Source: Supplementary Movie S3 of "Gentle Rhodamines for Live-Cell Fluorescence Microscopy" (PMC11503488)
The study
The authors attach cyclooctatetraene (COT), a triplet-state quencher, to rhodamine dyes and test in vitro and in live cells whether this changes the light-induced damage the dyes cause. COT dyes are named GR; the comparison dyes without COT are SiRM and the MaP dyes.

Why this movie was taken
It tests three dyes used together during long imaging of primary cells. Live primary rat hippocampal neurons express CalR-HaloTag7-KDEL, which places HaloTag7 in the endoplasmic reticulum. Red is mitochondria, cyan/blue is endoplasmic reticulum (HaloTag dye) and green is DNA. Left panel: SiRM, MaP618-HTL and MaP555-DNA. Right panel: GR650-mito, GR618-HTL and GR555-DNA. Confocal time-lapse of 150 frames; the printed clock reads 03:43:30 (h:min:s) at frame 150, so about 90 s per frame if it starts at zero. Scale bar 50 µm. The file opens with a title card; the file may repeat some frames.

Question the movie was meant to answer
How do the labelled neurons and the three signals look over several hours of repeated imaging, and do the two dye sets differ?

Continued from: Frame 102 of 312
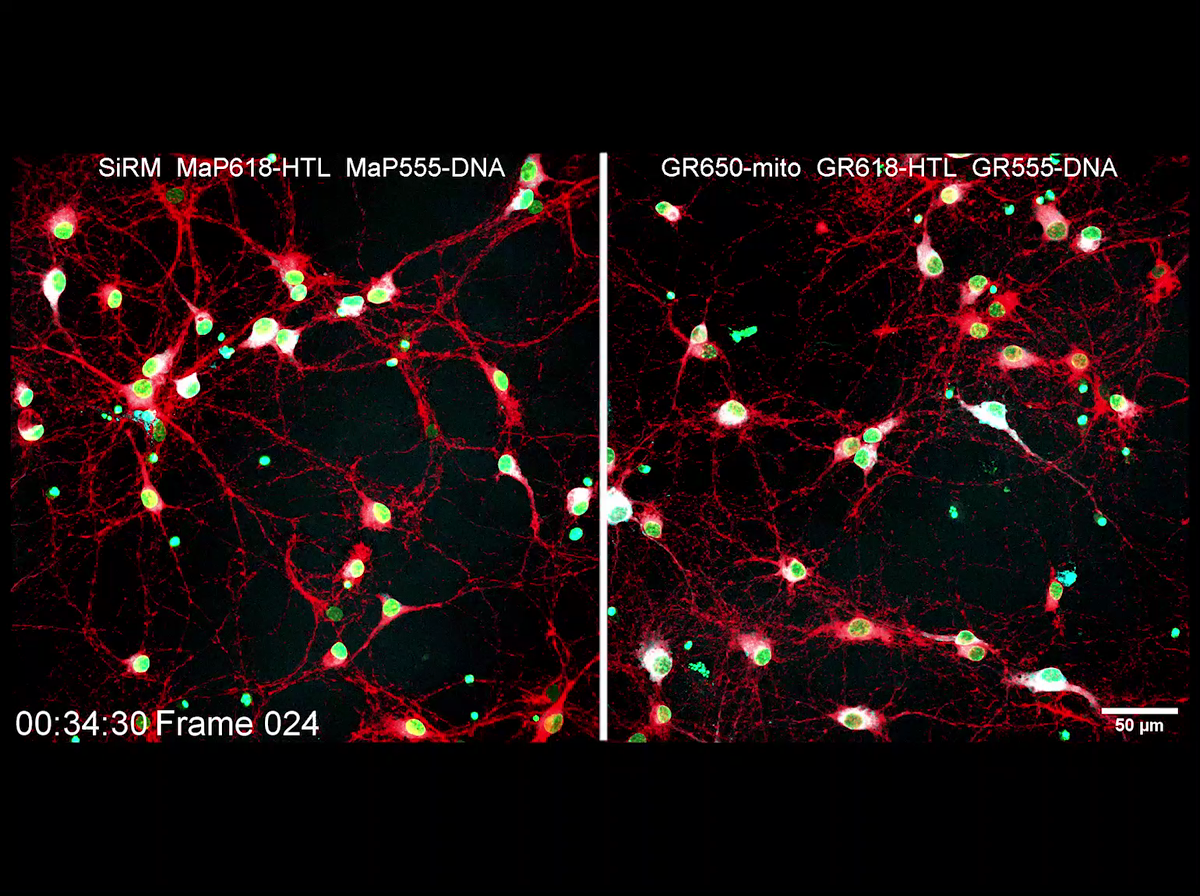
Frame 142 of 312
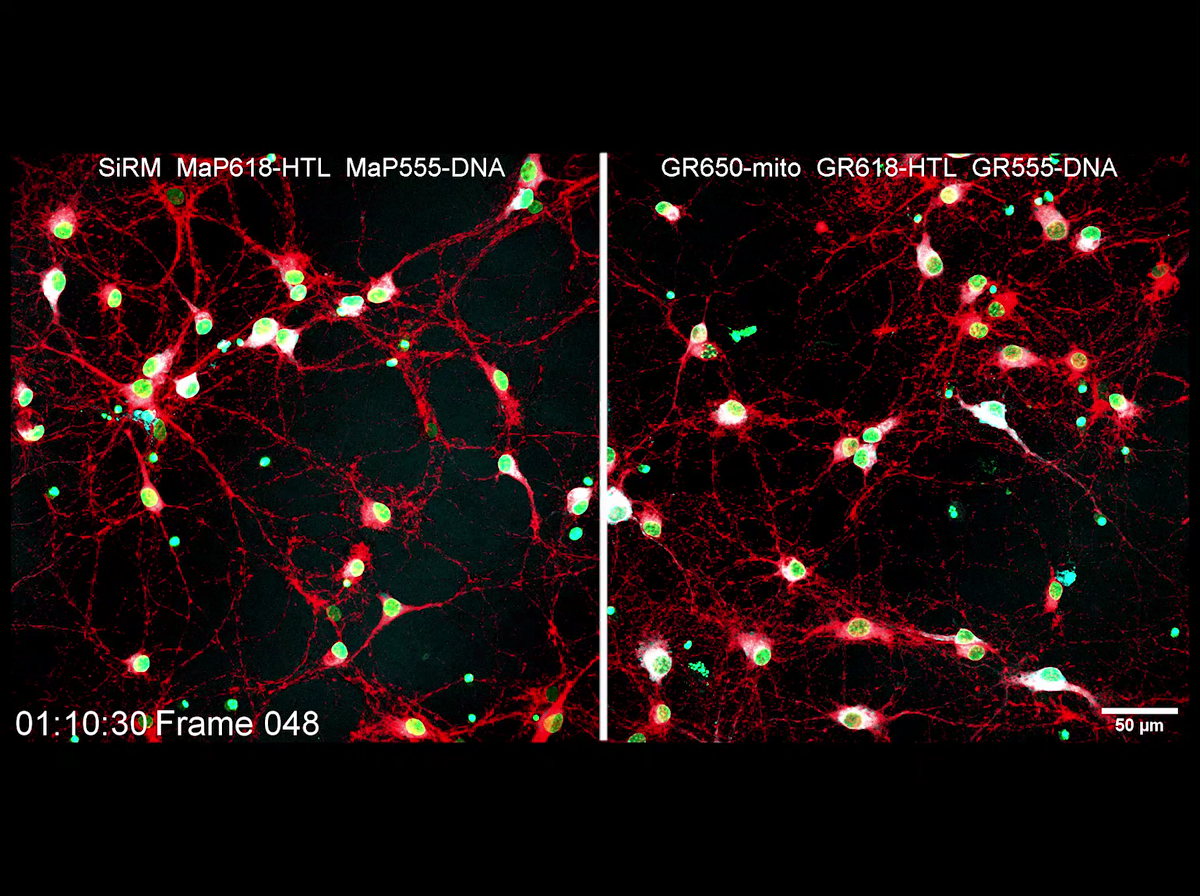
Both cultures still tolerate the imaging after more than an hour, so any oxidation so far has not outrun what these neurons can withstand or repair. SiRM and GR650-mito mitochondria still pack the somata and trace the same branches, without obvious swelling or dye release into the cytosol. The finest SiRM neurites may look slightly more broken into dots, but this is too subtle to call fragmentation. One SiRM cell with a dim nucleus and little ER dye, perhaps a glial cell, begins to gather the mitochondria of its long process into a mass beside its nucleus; altered transport or early stress could do this.

The strongly HaloTag-labelled GR neuron keeps a full soma and an unbroken process, so its ER lumen probably remains sealed. The HaloTag-channel haze keeps falling in the GR culture and rising slightly in the SiRM culture while labelled somata stay bright, again favouring unbound dye or uneven background over leakage.

The clumped nucleus beside a GR soma keeps its separate DNA-bright spots, which sharpen a little further, yet mitochondria still surround it. Persistent chromatin condensation is therefore likelier than a passing focus change, but cell death is not shown. One nucleus does not separate the dye sets, and COT's benefit remains undemonstrated.

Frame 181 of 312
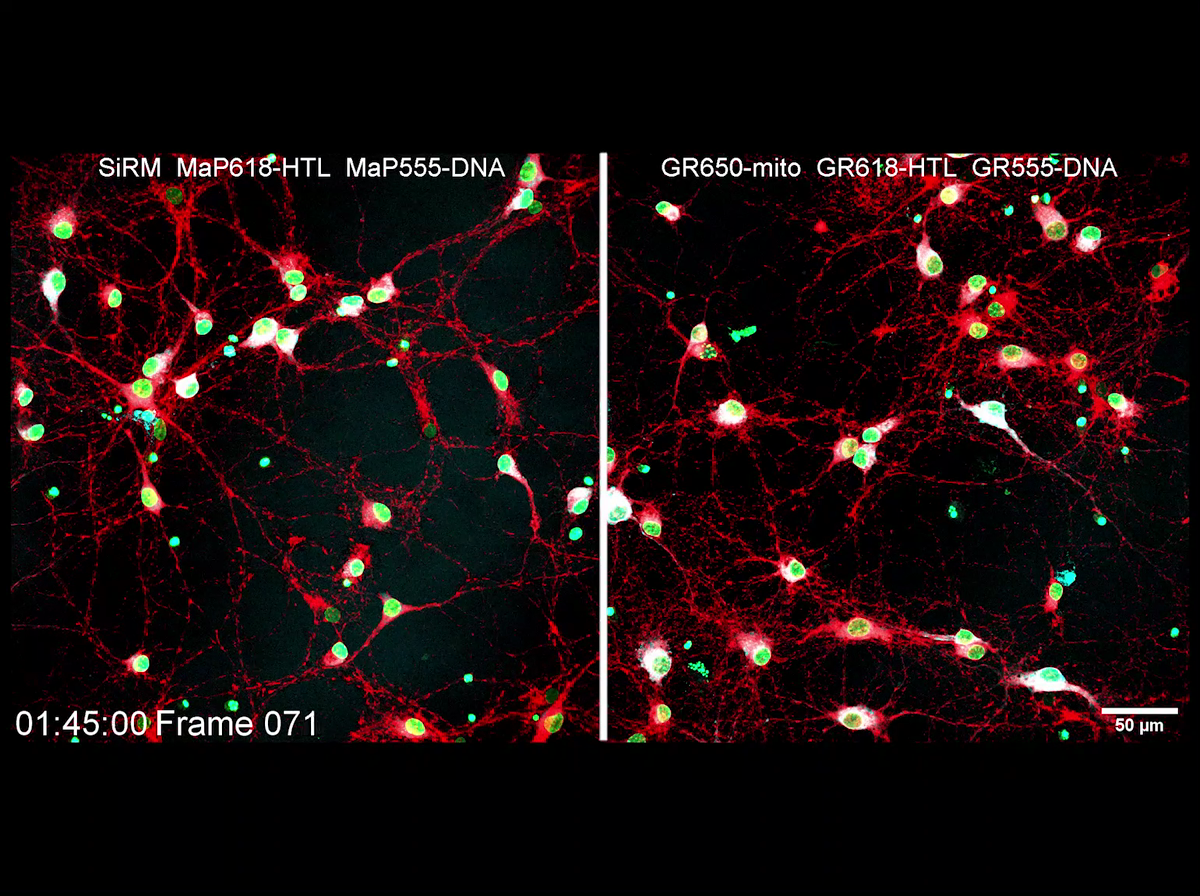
The first difference between the dye sets is emerging: mitochondria in the SiRM neurites seem to be failing, while those carrying GR650-mito look largely unchanged. Mitochondria that traced nearly continuous SiRM branches now form thinner, more broken rows of dots, most clearly in the second half of this interval; the neurite area they fill falls by about a fifth, against a few per cent in the GR culture. Singlet oxygen damage to inner membranes could cause this by promoting fission or by lowering membrane potential so that dye escapes; bleaching would also dim fine processes. Nearby nuclei stay sharp, so focus loss is a weaker explanation.

One SiRM neuron at the culture's edge starts to fade, losing much of the thin mitochondrial rim of its cell body but keeping the dense patch beside its nucleus. In SiRM cells with dim nuclei and little ER dye, possibly glia, mitochondria thin out along the processes and pack beside the nucleus. ER-filled somata and nuclei otherwise persist, so injury appears mitochondrial before it is cellular.

In the GR culture, the clumped nucleus keeps its separate DNA-bright spots inside a mitochondria-filled cell, so its cause remains unclear but the cell has not collapsed.

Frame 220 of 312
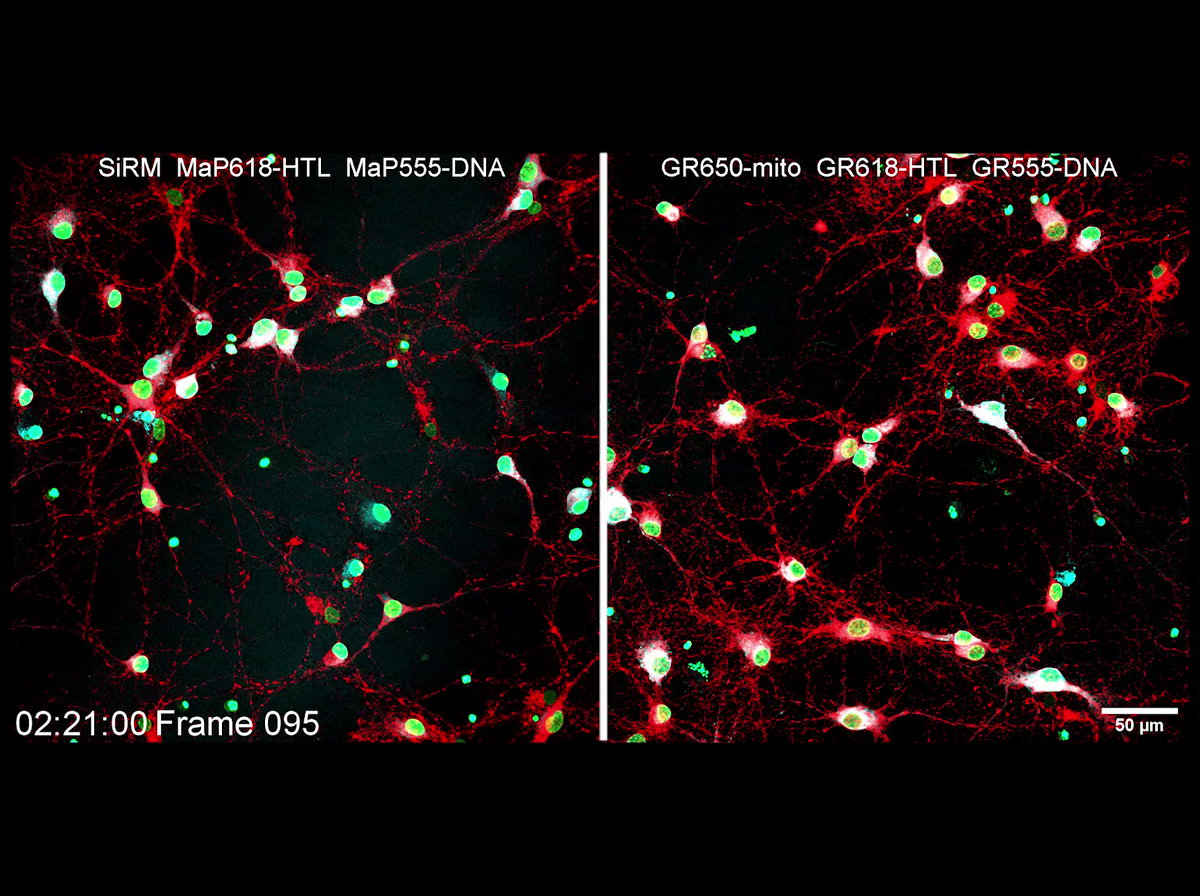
Individual SiRM neurons now lose their mitochondria one after another, so the slow decline in neurites has become abrupt somatic collapse. The fading neuron at the culture's edge goes first, losing the patch beside its nucleus between about 01:46 and 01:52. In one soma in the sparse central area, mitochondrial signal drops out between 02:03 and 02:09; a neighbour below it and an elongated neuron nearby follow by about 02:16. The collapse leaves a weak, increasingly patchy halo of HaloTag dye around a more uniform, strongly DNA-stained nucleus, and the elongated neuron's nucleus also becomes smaller and rounder.

Bleaching cannot explain this, because neighbours given the same exposures keep their mitochondria. More likely, accumulated oxidation reaches a threshold, membrane potential fails and dye escapes, perhaps through permeability transition. In the two central somata the HaloTag signal does not drop when the mitochondria go, so the halo is ER dye unmasked by mitochondrial loss rather than evidence of a leaking plasma membrane. Staggered collapses fit cell-to-cell differences in dye load or repair capacity. Meanwhile, SiRM neurites thin into sparser dots.

GR neurons keep full somata and mitochondria-lined branches, so the difference between dye sets now extends from neurites to somata.

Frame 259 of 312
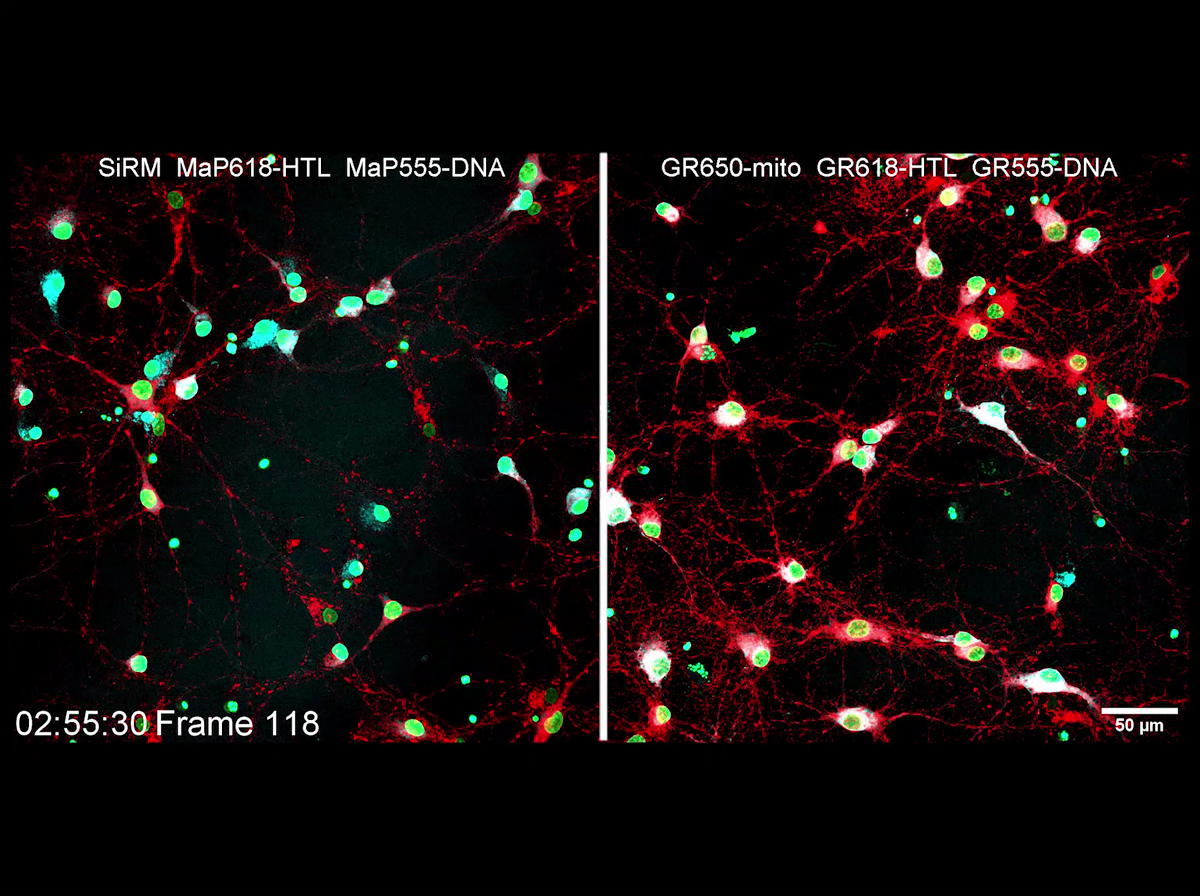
More SiRM neurons now lose their mitochondria, still cell by cell. Near the central neurite hub and along the bundle leading from it, two somata lose mitochondrial signal by about 02:28 and a third by about 02:30; a strongly HaloTag-labelled neuron at the culture's edge follows by about 02:38. That third soma touches a neighbour that keeps its mitochondria for some 25 minutes longer and only starts to fade at the end of this interval, so the collapse does not pass quickly between touching cells; thresholds crossed within each cell fit better.

The last two cells keep bright HaloTag dye after mitochondrial loss, although the ER becomes grainy and ragged. Mitochondria therefore fail before ER contents are lost, probably as membrane potential collapses. In other work, calcium entry breaks hippocampal ER into vesicles before overt damage, and this can reverse (PMC2668765); something similar may follow mitochondrial failure here.

SiRM neurites keep thinning into scattered dots, so surviving somata probably have poorly supplied processes. GR neurons keep full somata and mitochondria-lined branches. The clumped GR nucleus keeps its size and its separate clumps, which brighten, and mitochondria still surround it, so this cell has not collapsed as the SiRM neurons do.

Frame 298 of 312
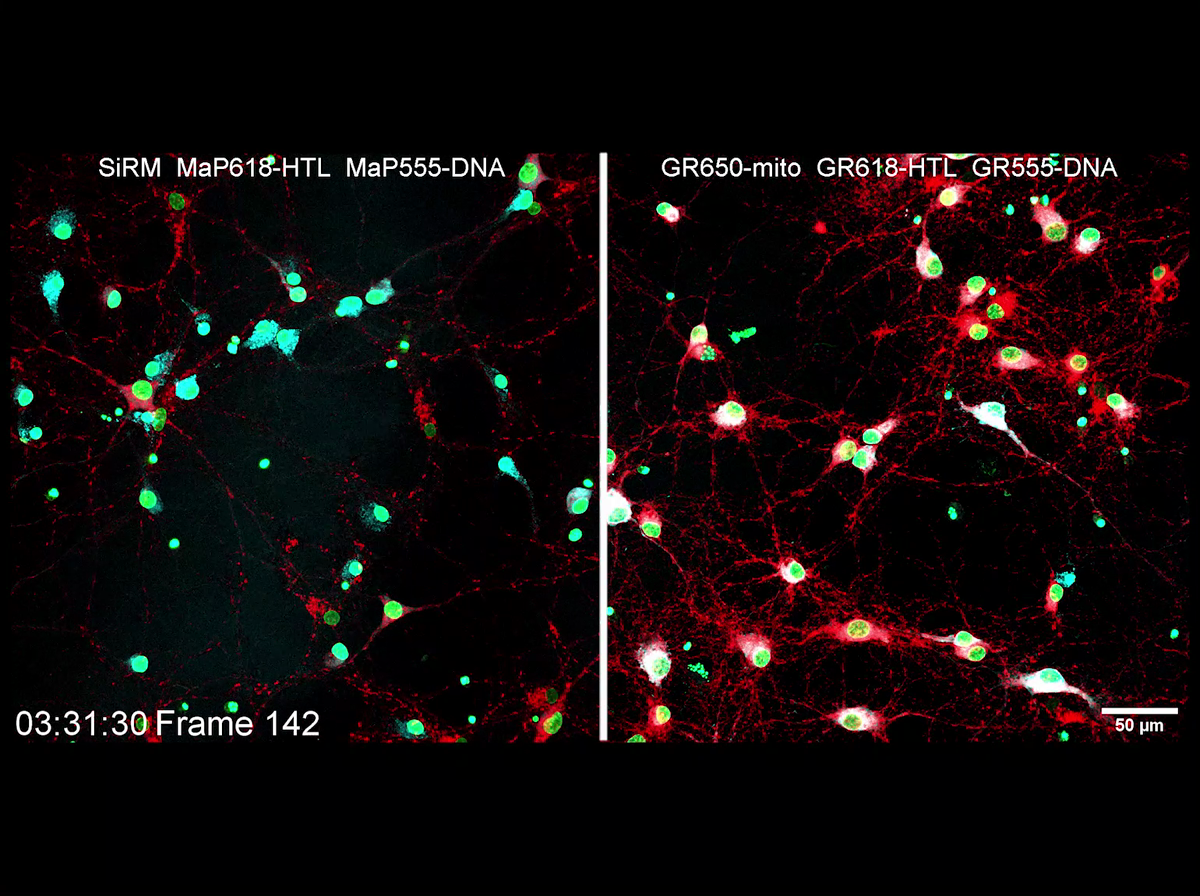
Mitochondrial collapse has now reached most of the HaloTag-labelled SiRM neurons, still through staggered, abrupt losses. The soma that touches an earlier-collapsed cell loses its mitochondria by about 03:00, and the neuron just below the neurite hub loses its somatic and process mitochondria by about 03:01, keeping its nucleus and a weak ER remnant. A neuron with one long process is lost by about 03:10 and the bright soma beside the hub by about 03:13; several others in the bundle and around the culture's edge have followed by 03:31. Bright HaloTag dye persists in several of these cells, so mitochondrial failure again comes before loss of ER contents.

The delay between touching cells still fits individual thresholds, although it does not exclude local spread.

The hub neuron and a few cells with dim nuclei and little ER dye keep their mitochondria, though in the latter these stay bunched beside the nucleus. They may be glia, spared by lower dye load or stronger antioxidant defences. A rounded, strongly HaloTag-labelled neuron at the edge dims only gradually, so ER dye load alone does not set the outcome.

GR somata remain full, but mitochondrial signal in their fine neurites is now about a fifth to a quarter below its starting level and in places looks more dotted. Slow bleaching or mild mitochondrial damage could explain this, so COT's protection may be substantial without being complete.

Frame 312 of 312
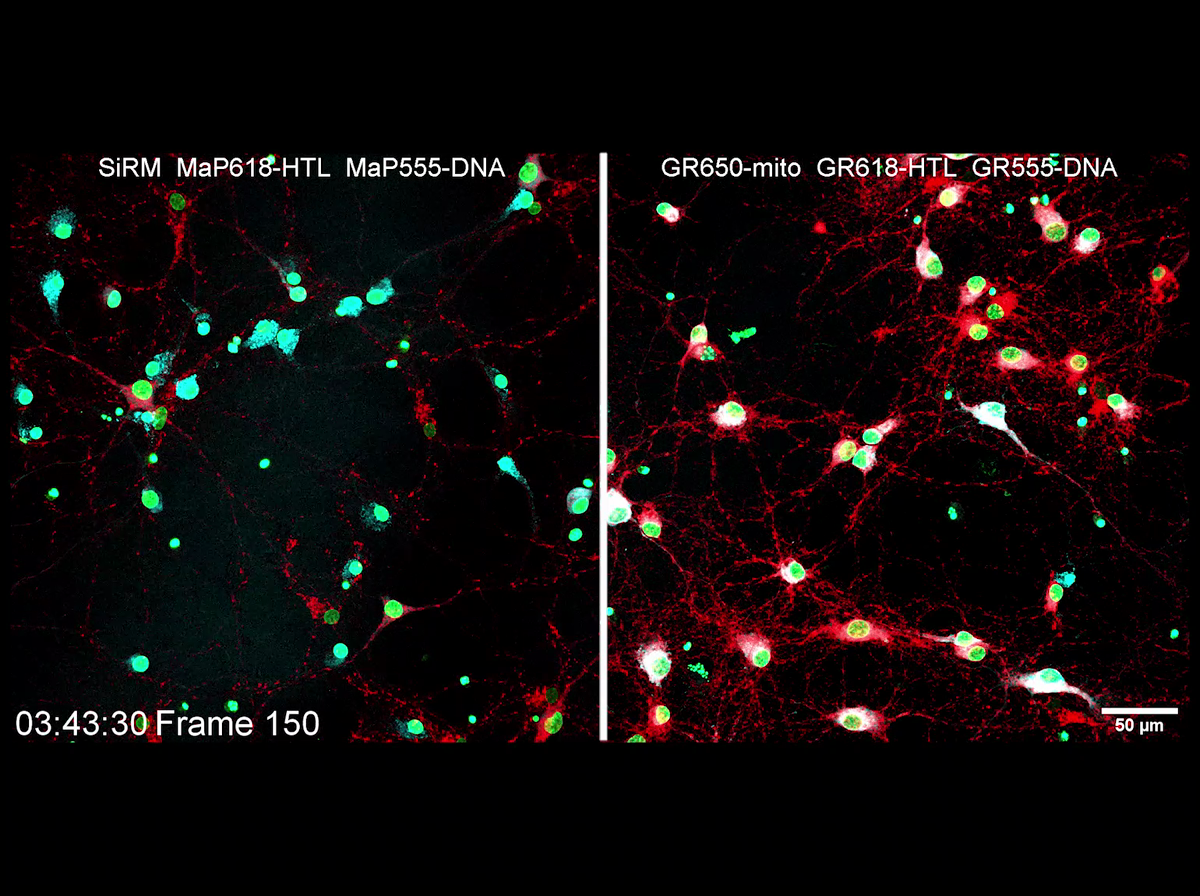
One more SiRM neuron completes mitochondrial collapse. Beside the bundle along the lower edge of the sparse area, a soma that still held a little mitochondrial signal at 03:31 loses it by about 03:36, leaving a faint ER remnant; by the end its nucleus is smaller and slightly rounder. The neuron closest to it along that bundle keeps its mitochondria to the end, as do the hub neuron and the dim-nucleus cells that may be glia, so cells under the same exposures still differ in tolerance. Cells that collapsed earlier show no recovery of mitochondrial signal, which argues against brief depolarisation.

GR neurons end with full somata, mitochondria-lined branches and mostly intact nuclei. Their neurites have lost about a quarter of the area filled by mitochondrial signal, whereas SiRM neurites have lost more than four fifths. This fits COT draining triplet states before singlet oxygen builds up, but with one field per set and all three dyes changed together, the movie cannot say which dye mattered most. The frames show mitochondrial failure in the SiRM cells; death remains inferred.

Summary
Hippocampal neurons rely on mitochondria to power the soma and long neurites, while their ER stores calcium and folds proteins. Excited dyes can generate singlet oxygen beside these organelles; COT should drain the triplet state that produces it. Both cultures began with mitochondria-filled somata and branches and stayed structurally stable through 00:34:30, apart from one GR nucleus whose DNA gathered into clumps that lasted to the end in a mitochondria-filled cell. After an hour SiRM neurites broke into sparser dots, and mitochondria in some dim-nucleus SiRM cells bunched beside the nucleus. From about 01:46, individual SiRM somata abruptly lost mitochondrial signal: first one at the culture's edge, then three from about 02:03, until most HaloTag-labelled neurons had collapsed by 03:31 and another followed by 03:36. HaloTag dye mostly stayed through the collapse while the ER turned grainy; it faded later in some cells, and many nuclei became more uniform, some rounder or smaller. GR neurons kept full somata and mitochondria-lined branches to 03:43:30, although mitochondrial signal in fine neurites fell by about a quarter. The delay and staggered timing probably reflect oxidation exceeding each cell's repair capacity. Cell death is inferred, not shown.

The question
Yes, the dye sets differ: SiRM/MaP neurons progressively lose mitochondrial signal, then ER integrity and nuclear texture, whereas most GR neurons retain all three. Frames 63 and 102 show comparable early health, 181 the neurite decline, 220 to 298 the collapses, and 312 the final contrast, when SiRM neurites have lost more than four fifths of the area filled by mitochondrial signal and GR neurites about a quarter. The movie answers the descriptive question clearly but the mechanism only partly. Bleaching alone cannot explain abrupt, cell-specific loss with ER and nuclear remodelling. However, it shows one field per set, all three dyes change together, dye loading may differ, and no unilluminated control appears. It therefore supports COT protection without proving it or identifying the responsible dye. COT also lowers the phototoxicity of cyanine mitochondrial dyes in other cells (PMC8161535).

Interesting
1. Mitochondrial signal disappears while several SiRM neurons retain bright, grainy ER. Energy failure or calcium overload could fragment the ER before its contents escape; in other work calcium entry splits hippocampal ER into vesicles, sometimes reversibly (PMC2668765). I am confident of the order, but not of the cause. Calcium and membrane-potential reporters, with a plasma-membrane integrity dye, could test it.

2. Some SiRM cells with dim nuclei and little ER dye keep their mitochondria, although these bunch beside the nucleus. They may be glia with stronger antioxidant defences, or cells spared by low HaloTag dye load. Load alone seems insufficient, because several of the brightest neurons collapsed late and one strongly labelled neuron only dimmed. Confidence is low to moderate. Staining afterwards for GFAP and MAP2, and relating survival to initial dye load, could separate these explanations.

3. SiRM neurites deteriorate before most somata collapse. Thin processes may have less repair capacity, or mitochondrial transport may fail first; bleaching may contribute. I am fairly sure of the sequence, but unsure of the mechanism. Illuminating only neurites or only somata while tracking mitochondrial movement with a genetically encoded marker would test this.

